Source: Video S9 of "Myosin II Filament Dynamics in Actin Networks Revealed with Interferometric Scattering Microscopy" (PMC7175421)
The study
The authors rebuild a minimal cell cortex without cells. Actin filaments are tethered by a linker protein to a supported lipid bilayer on glass, and muscle myosin II filaments (actin and myosin purified from chicken breast) and ATP are added. They film it by interferometric scattering (iSCAT) microscopy, a label-free method whose signal scales with mass, to relate myosin filament behaviour to the state of the network.

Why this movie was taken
It looks at one region containing an acto-myosin cluster, in a network already in its contracted state. There is no fluorescent marker; scattering objects have negative contrast, and myosin II filaments give a much stronger signal than actin. The time median was subtracted from every frame, so constant signal is removed and grey means no difference from the median; darker means more scattering than the median, brighter means less. Single panel, 635-nm laser setup; printed clock 0 to 59 s, 300 frames (about 5 per second). Scale bar 2 µm. The cluster is not marked in the frames.

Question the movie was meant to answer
What do myosin II filaments do in and around an acto-myosin cluster over time?

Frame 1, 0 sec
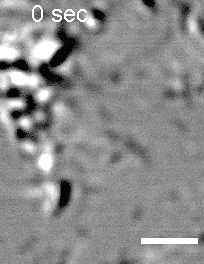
This is a cell cortex stripped to its working parts: actin filaments linked to a fluid lipid bilayer, bipolar myosin II filaments, and ATP. Each myosin filament carries heads at both ends. As the heads cycle through ATP they bind actin, pull toward its barbed ends and release, so a filament that grips two actin filaments can slide them together. In earlier work on such networks, this pulling gathers actin and myosin into dense clusters. Here that contraction has already happened, and the experiment asks whether the myosin in and around a cluster stays locked in place or keeps moving, binding and leaving.

The probable cluster is the crowded region at one side of the field, where strong excesses and deficits of scattering sit side by side. Because the median is subtracted, these mean that myosin-rich mass is now placed differently from its usual arrangement, so the contracted cluster seems to be still rearranging. Rod-like objects about 1 µm long, at its edge and just beyond it, are probably myosin II filaments or small bundles of them. Fainter streaks farther out could be shifted actin or weakly attached myosin. The even areas need not be empty, since stationary actin and myosin cancel out. One frame cannot give direction or binding time.

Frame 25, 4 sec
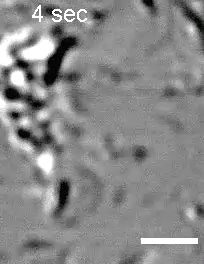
The cluster's edge is remodelling within seconds, although some of its parts hold their place. Two strongly scattering, myosin-rich rods meet there. The lower one first points outward, then shortens into a compact knot and lines up with the upper rod, so that by 4 s they form one continuous rod nearly 2 µm long. Probably heads at one end held actin while the free end swung round and found new binding sites along the same bundle; motor pulling or thermal pivoting could each do this. Deeper in the cluster, a band of excess mass breaks up while several neighbouring spots barely move. The separate rod beyond the cluster also stays put, as expected for myosin held by many heads.

In the surrounding network, several faint short rods make directed runs. Three pass on the open side of that separate rod in nearly the same direction, each covering 1 to 1.6 µm at 0.7 to 0.9 µm/s, and another slides toward the cluster's upper edge. Diffusion would not hold one heading, so these are probably myosin filaments walking along stationary actin that the subtraction hides. Other rods vanish in under a second, which suits brief binding. Far from the cluster, a long dense streak has emerged, probably a bundle moving into a new position.

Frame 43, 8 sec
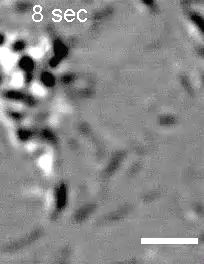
The cluster edge comes apart where it had only just joined. The lower knot pinches away from the upper rod between about 5 and 7 s and then stays almost in place. The upper rod's inner end bends toward the cluster core, and in the last second its outer tip draws in by roughly 0.4 µm. My earlier idea that one filament had rebound along a shared bundle now looks weaker; these were probably separate myosin assemblies briefly lying end to end. The gap suggests motors pulling one inward while the other stayed anchored, though detachment and pivoting would also fit. Just inside, a thin excess of mass thickens into a compact body, by local gathering or new binding.

Outside, faint rods travel with a purpose. In the last second or so one crosses about 1 µm of open network to the flank at roughly 0.9 µm/s, a first sign that myosin is carried to the cluster. A branched group gives way to an arc, then to a straight rod, at the place where runs coming past the strong rod turn toward the flank. Filaments rounding a bend or a crossing in the actin would do this, as would swinging or exchange. The strong rod nearby barely moves, so firmly held and travelling myosin coexist.

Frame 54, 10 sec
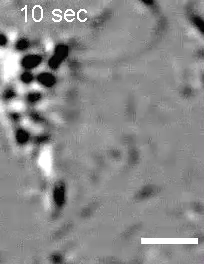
The cluster's core splits and tightens while its outer margin keeps exchanging mass with its surroundings. An elongated myosin-rich band separates into two compact bodies by about 9 s, and a neighbouring dumbbell divides into two, its outer lobe broadening sideways. Motors probably pull mass along actin toward separate anchors, although partial detachment or tilting could look similar. The upper edge rod persists, still tilted toward the core, and the strong rod below the cluster barely shifts, so many heads probably hold each one.

On the flank facing the open network, scattering falls below its median around 9 s and is largely restored by 10 s, as faint strands sweep through. Myosin or loose actin there probably leaves and is replaced, or swings out from a tethered end. Farther out, one rod crosses about 1.5 µm of open network toward the cluster at 0.7 µm/s. It keeps its course while its long axis swings, at times lying across the path, so perhaps heads at one end walk along actin while the other end hangs free. Another runs past the strong rod at nearly 1 µm/s. Turning is therefore no sign of drifting. A faint long arc now seems to reach toward the cluster, possibly a displaced actin filament or thin bundle.

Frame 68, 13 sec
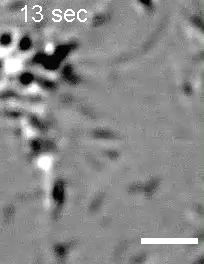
The cluster margin takes on new mass while its interior is rearranged. Beside the upper edge rod, where only a faint patch lay at 10 s, a strongly scattering body appears by 11 s, first touching the rod and then separate. Most likely a myosin filament or small bundle arrived from the network and gripped cluster actin with several heads, although mass shifting out from the rod would look similar. A second arrival is clearer: the rod that was crossing the open network keeps its course at about 0.7 µm/s, having come over 3 µm since 8 s, and by 13 s meets that same marginal body and becomes continuous with it.

One of the core bodies joins the upper rod around 12 s, so the earlier separation there was not lasting. Just below, a compact body thins to a faint streak, and near the cluster's foot a dense spot fades as another strengthens beside it. Motors may be hauling mass between anchors, but detachment and rebinding also fit.

The strong rod below stays put. Other faint rods also move inward by about 1 µm. The long arc persists throughout, making actin more likely than loose myosin.

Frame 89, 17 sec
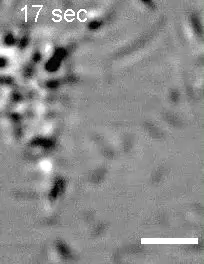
The cluster's edge sheds connections and compacts. The core body that had joined the upper rod thins at the junction and is separate by the end of 15 s, and from about 16 s the rod's outer end fades, leaving a shorter dumbbell. Motors may be drawing the outer part inward, but partial detachment or tilting would also fit.

The body that appeared at 11 s does not stay as it was. By 14 s it links with a neighbouring core fragment into one bent band, then by 17 s its outer half weakens while the inner half remains. Myosin bound at the margin therefore seems either to be hauled inward or to leave within several seconds.

Even firmly held myosin has some freedom: the strong rod below, steady until about 16 s, now tilts, as if some heads let go while others hold. In the open network, faint rods again make short runs, mostly toward the flank. The long arc becomes more distinct and straighter and edges sideways toward the cluster at about 0.03 µm/s, while a particle far off holds its place. An actin bundle being drawn in by the cluster would do this.

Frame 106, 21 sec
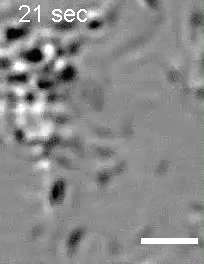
The cluster's edge turns over its most durable myosin: the upper rod, present from the start, is dismantled within about a second. It briefly regains its outer length at 18 s, then shortens and narrows. Near the end of 19 s its inner part merges with the neighbouring core body, which swells and then condenses into a compact spot by 21 s, while little remains at the old site. Motors probably hauled some of the rod inward, though part may have detached.

Just below, the outer half I described as weakening at 17 s returns, so it was not permanently lost. It strengthens into a continuous rod, reaches into the open network late in 19 s, then becomes a compact marginal body by 21 s. Perhaps one end released, searched and rebound, or an arriving filament joined it; a faint rod is running toward this margin at about 0.7 µm/s.

The strong rod below comes nearly upright around 18 to 19 s but is tilted again by 21 s, rocking in place. The one farther from the cluster swings to the opposite tilt and shifts about half a micrometre, and from 19 s it starts to advance, suggesting a looser hold.

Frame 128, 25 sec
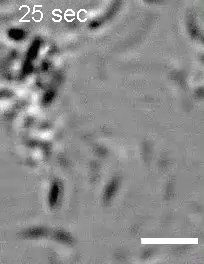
A myosin-rich rod in the open network now makes a long, steady directed run. The loosely held rod farthest below the cluster advances roughly along its own long axis from 21 to 25 s, covering about 2 µm at a fairly steady 0.5 µm/s. Thermal wandering should reverse often, so its heads are probably walking it along an actin track, although a moving bundle could also carry it. It passes the strong rod, which swings back upright by about 24 s yet stays at its place, presumably because its heads grip opposing or fixed actin.

In the cluster, the marginal body joins its inner neighbour into a rod by 24 s. That rod then branches and collapses within about a second to a compact body nearer the foot. Deeper in, a transverse rod tilts and merges with the core body into one straight rod over 1 µm long, probably myosin realigned on shared actin.

Near the site the runner left, two rods lying end to end appear within the last second, too abruptly to tell whether they landed or slid in.

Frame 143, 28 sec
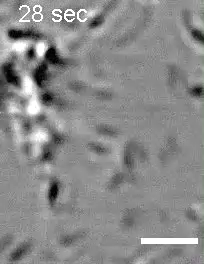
Myosin now seems to share routes through the network, and the routes curve toward the cluster. The runner continues at about 0.5 µm/s until 26 s, then slows, bends and spreads into a branched group beside the cluster, where earlier groups had also lingered. It is probably held up at a crossing or turn in the actin; single nonmuscle myosin filaments also stop where actin filaments cross (PMC5829915). One of the end-to-end pair follows nearly the same path at roughly 1 µm/s, which favours a common actin track over chance drift. Its partner slides the opposite way, passing below the cluster, so actin polarity probably differs on that side.

Beyond the bend, faint rods slide toward the flank by about 1 µm each, one slowing near a neighbour that hardly moves. Such runs could supply the cluster.

In the cluster, the newly formed straight rod breaks up by 26 s. Strong bodies then build at the margin and deeper inside, leaving a mass deficit between them; hauling toward opposed anchors or exchange would fit. One marginal body and the strong rod below hold, presumably through many heads.

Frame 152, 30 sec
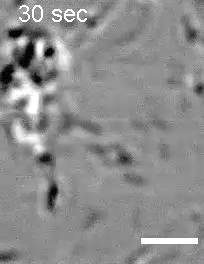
Network myosin now briefly assembles into a chain reaching the cluster. Two faint rods and the branched group beyond them, where the runner stopped, begin apart; by late 29 s they line up as a strand about 2 µm long from the bend of the route to the cluster's flank, and by 30 s it breaks, leaving one segment against the margin. Filaments probably gathered along one actin bundle or crossing, though a bundle shifting into place would look similar. Below, another faint rod advances about 1 µm at roughly 0.6 µm/s, roughly along its own axis and in the same direction as the runner before it.

In the cluster, the strong bodies at the upper margin and just inside fuse, then part within a second. The outer one shrinks to a spot, mass beyond it falls below the median, and a deeper body lengthens into a strong rod. Inward hauling fits, but separate loss and gain cannot be excluded. The marginal body I called firmly held dims at 30 s, too briefly so far to count as release. The strong rod below stays, bending slightly.

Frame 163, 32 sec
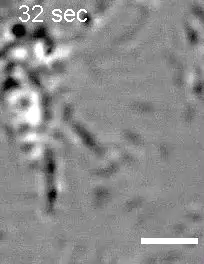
The network now sends a myosin-rich assembly inward. The branched group left when the chain broke gathers into an arched rod, then shifts most of its mass to the end nearer the cluster by about 31 s. It condenses to a compact body, creeps on, and by 32 s has stretched into a rod about 1.4 µm long pointing at the margin. Its dense part has advanced roughly 1 µm or more. This is probably the runner resuming its journey with added myosin: the path followed since 19 s is over 5 µm, first past the strong rod and now straight toward the flank. Identity through the crowded bend is not certain, and a bundle being pulled in would look similar. Entry is not yet visible.

At the cluster's foot, the dense spot lengthens and links with the strong rod, forming a line over 2 µm long, probably along shared actin. The marginal body that dimmed at 30 s is back within half a second, so it had kept its hold. The deep rod that formed by 30 s has gone by 31 s, so core myosin remains as changeable as the edge.

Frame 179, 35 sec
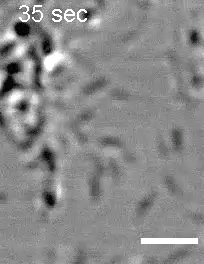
A network assembly now delivers its myosin to the cluster, the step I could not yet see. The inward rod's dense part covers almost 1 µm in roughly half a second. By late 33 s it meets the margin nearly end-on, shortens there, and by 34 s a curved band lines the flank in its place, thinning and shifting toward the foot by 35 s. Motors at its leading end probably gripped cluster actin and pulled the rest in; it may then have realigned along peripheral actin, though rearranged resident mass could also form that band.

The strong rod receives a brief visitor. A strongly scattering tail appears at its outer end within a fraction of a second at 32 s, hooks sideways and separates by 34 s as a short rod, which slides away at about 0.8 µm/s along the route the runner took. The strong rod loses no scattering as it goes, so a filament that landed, bound for about a second and moved on fits better than one peeled off. This is not good evidence of release. Meanwhile, the line from foot to strong rod breaks, leaving two compact bodies, so that link was temporary.

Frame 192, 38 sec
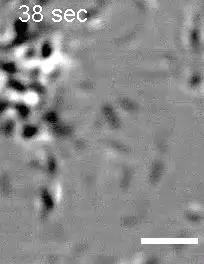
A curved, myosin-rich rod from the open network seems to be captured at the cluster's flank, a second apparent delivery after the one at 33 s. It lies just outside around 36 s, shortens, spans the edge as a longer strand by late 37 s, and condenses by 38 s into a dense spot with a fainter tail pointing outward. Its leading part comes in roughly 1 µm in under two seconds. Leading heads probably gripped cluster actin and hauled in the rest, though resident mass could add to the spot.

Inside, the curved band from the earlier arrival does not last: it breaks up, and by 38 s the core is a set of separate compact bodies, as if new myosin is soon redistributed among several anchors.

In the network, several faint rods advance in nearly the same direction past the strong rod, some faster than 0.7 µm/s; they are not aimed straight at the cluster but follow the curve that leads there. Another travels about 2 µm inward at a steady pace while repeatedly turning. Its course does not waver, so a few heads, perhaps at one end, seem enough to keep it walking. The strong rod below still stays in place.

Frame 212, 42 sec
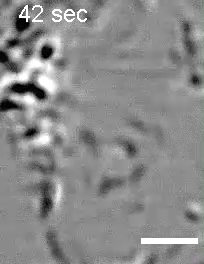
The cluster keeps taking in network myosin, but its grip at the margin can be short-lived. The spot captured at the flank loses its outward tail and stays compact until 40 s, then fades within about a second, so that capture did not become lasting attachment there. It may have been hauled inward or detached. Meanwhile the turning rod completes its inward run of over 2 µm and from about 39 to 40 s touches the flank and fades. Beside that contact, two core bodies join into a bent band over 1 µm long; motors probably pulled them together along shared actin, perhaps with the arrival's mass. The upper marginal spot holds throughout.

In the network, two rods also shift inward by about 1 µm, turning as they go, on the last leg of the curved route to the flank. Near the strong rod, a faint strand touches its side around 39 s, later lies by its outer end, then disappears, suggesting a passing, weak attachment. A curved rod then advances toward that end, while the strong rod lengthens but stays in place.

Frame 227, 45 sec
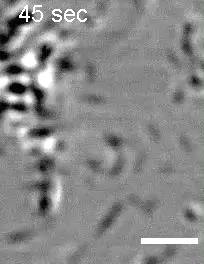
A second large rod sets out on the curved route that the runner took at 21 s. Approaching the strong rod's outer end, it does not dock: it swings to the opposite tilt within about a second, then slides along its own axis at roughly 0.6 µm/s, with a faint strand in line behind it. Its path is nearly the runner's, below and then past the strong rod, so the actin track there has lasted more than 20 s and keeps the same polarity, though a moving bundle could look alike. The strong rod stays in place.

At the cluster's foot, a network rod briefly bridges to a marginal body late in 43 s, then lets go, shrinks to a spot and fades; the body is longer by 45 s, so some mass may have transferred.

Above it, the bent band holds until 44 s, then extends an arm toward the foot and largely parts from its inner half, perhaps pulled between two anchors. The durable upper marginal spot thins by 45 s while a new body strengthens about 0.7 µm outside it. Outward transfer or an arriving filament would both fit.

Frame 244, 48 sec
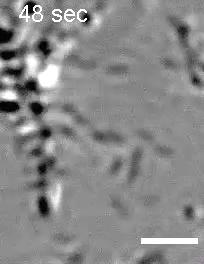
The large rod extends its directed run, covering about 2 µm by 48 s at roughly 0.7 µm/s on average and slowing toward the end. It keeps sliding lengthwise while its axis swings more upright, as its track curves round toward the bend beside the cluster. Like the runner before it, it is not leaving: it ends this interval nearer the cluster's core than it began. A moving bundle would look similar.

Nearby rods line up between 46 and 48 s into a strand about 2.5 µm long that reaches the cluster's flank, then separates into segments. It lies along the same last leg as the chain at 30 s, which suggests a lasting actin path that myosin occupies intermittently; no entry is visible.

In the cluster, the bent band narrows at its middle by 46 s and ends as two compact spots, supporting pulling toward separate anchors. The body outside the upper marginal spot fades after 46 s while that spot thickens, then compacts. Inward transfer or detachment would fit, so its hold was brief. The strong rod stays in place.

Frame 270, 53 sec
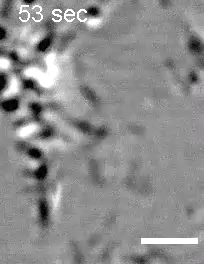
Network myosin now gathers into a denser assembly that closes on the cluster. The large rod reaches the bend of the route and, like the runner there at 27 s, is held up: it stands upright at 49 s, meets two rods lying end to end along the last leg by 50 s to form a T, and by 51 s the group has become one bent, stronger rod. This moves toward the flank at about 0.4 µm/s, condenses, then stretches by 53 s, its inner tip having advanced roughly 0.8 µm. Probably a crossing or turn in the actin stalled the rod until motors gripped the track into the cluster; chance overlap is possible. Since 42 s the path followed is about 6 µm. Entry is not yet visible.

At the upper margin, a myosin body builds by 49 s, is drawn out as a strand by 51 s and is gone by 53 s, another brief hold. Just inside, the mass deficit spreads into the core, so myosin or actin has left or been hauled deeper. Toward the foot, bodies line up with the strong rod around 52 s, then partly separate; that rod lengthens but stays in place.

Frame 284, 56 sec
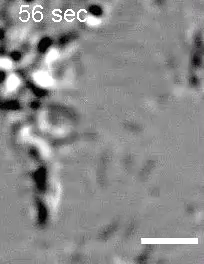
The cluster now seems to take up the network assembly that was closing on it. By 54 s the assembly stretches into a strand about 2 µm long that joins the core. The strand then thins while its outer end gathers into a compact body by 55 s, and that body moves in about 1 µm over roughly two seconds. At 56 s a faint arc bordering a loop about 1 µm across lies at the flank instead. Motors gripping core actin probably reeled the group in, bending a thin actin-myosin bundle; mass raised above the bilayer could also look ring-like.

As the strand docks, core bodies join into a branched band, then separate again by 56 s, consistent with incoming tension briefly pulling anchors together. Beside the durable upper spot, a faint patch strengthens into a rod, through arrival or transfer. Toward the foot, one body thickens and nearly meets the strong rod, which stays anchored, while the body above it shrinks.

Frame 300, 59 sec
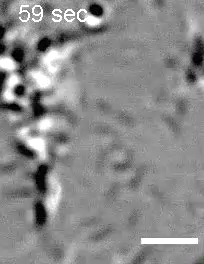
The cluster is still taking in and rearranging myosin as the movie ends. The loop at its flank collapses by 57 s to a diffuse patch that then fades; its mass was probably drawn in or dispersed. A short rod appears outside the upper margin, swings and moves in about 0.5 µm within a second, joining the rod beside the durable spot. They briefly form a line about 2 µm long, probably on shared actin, which then thins.

In the core, a transverse band forms by 58 s, then splits within half a second into a compact inner spot and weaker mass, from which an upright body strengthens. Toward the foot a body builds obliquely, while the strong rod stays in place.

In the network, a faint rod runs nearly 2 µm at about 0.7 µm/s along the first leg of the curved route and enters the group at its bend, while another assembly moves toward the flank. The route is thus still in use after a minute, and firmly held, running and briefly captured myosin coexist.

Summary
In this rebuilt cortex, bipolar myosin II filaments use ATP to bind, pull and release actin tethered to a bilayer. Although the network had already contracted, its myosin kept moving. Around the cluster, myosin-rich rods travelled along lasting curved routes, at about 0.4 to 1 µm/s, past the strong rod, round a bend and into the flank. Traffic there was nearly one-way: of about 80 straight runs longer than 0.6 µm, about 75 ended nearer the core. Two large rods probably made the whole journey of over 6 µm, at 19–33 s and 42–56 s, pausing where the route turns. Smaller ones reached the flank around 13 and 39 s. At the margin, bodies joined, split and vanished within seconds, and the upper rod was dismantled at 19–21 s.

One correction: the strong rod I called anchored crept about 0.9 µm over the minute while rocking. It is firmly held, not fixed. Its late lengthening is partly a link with bodies at the foot.

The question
The movie answers most of it. Myosin in the network is transported to the cluster, where some is held for many seconds and some for only one or two. Inside, bodies keep fusing and splitting, probably as motors pull between changing attachments. Loss is less certain: a captured spot faded at 40–41 s, but it may have been hauled inward, and the short rod that left the strong rod around 34 s had just appeared there and cost it no scattering. Median subtraction hides myosin that never moves, so the exchanging fraction cannot be measured. Without a label, crowded filaments lose their identity, and actin movement, height change or reshuffled resident mass can resemble arrival or release.

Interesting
First, the one-way traffic suggests that actin near this flank is sorted, with barbed ends toward the cluster. In simulated asters, motors walking to barbed ends sort actin polarity and collect in the core (PMC6171965). Below the foot, several rods ran the other way, so the order may be local. I am confident of the directions, less of the polarity. Two-colour tracking with a processive motor such as myosin V would test it.

Second, slow contraction may persist beneath the fast traffic. The strong rod crept at about 0.015 µm/s and a long faint arc was drawn toward the cluster at about 0.03 µm/s, while a particle elsewhere held its place, so stage drift is unlikely. The rod may belong to an actomyosin bundle being pulled sideways. Labelled actin and varied ATP would test this.

Third, inward supply is steady, yet captured bodies often disperse within seconds, and rods turned while keeping course, as if only one end held the track. Perhaps myosin walks in easily but finds few opposed filaments to grip at the margin. This is tentative. Sparse myosin labelling would give orientation and dwell times.

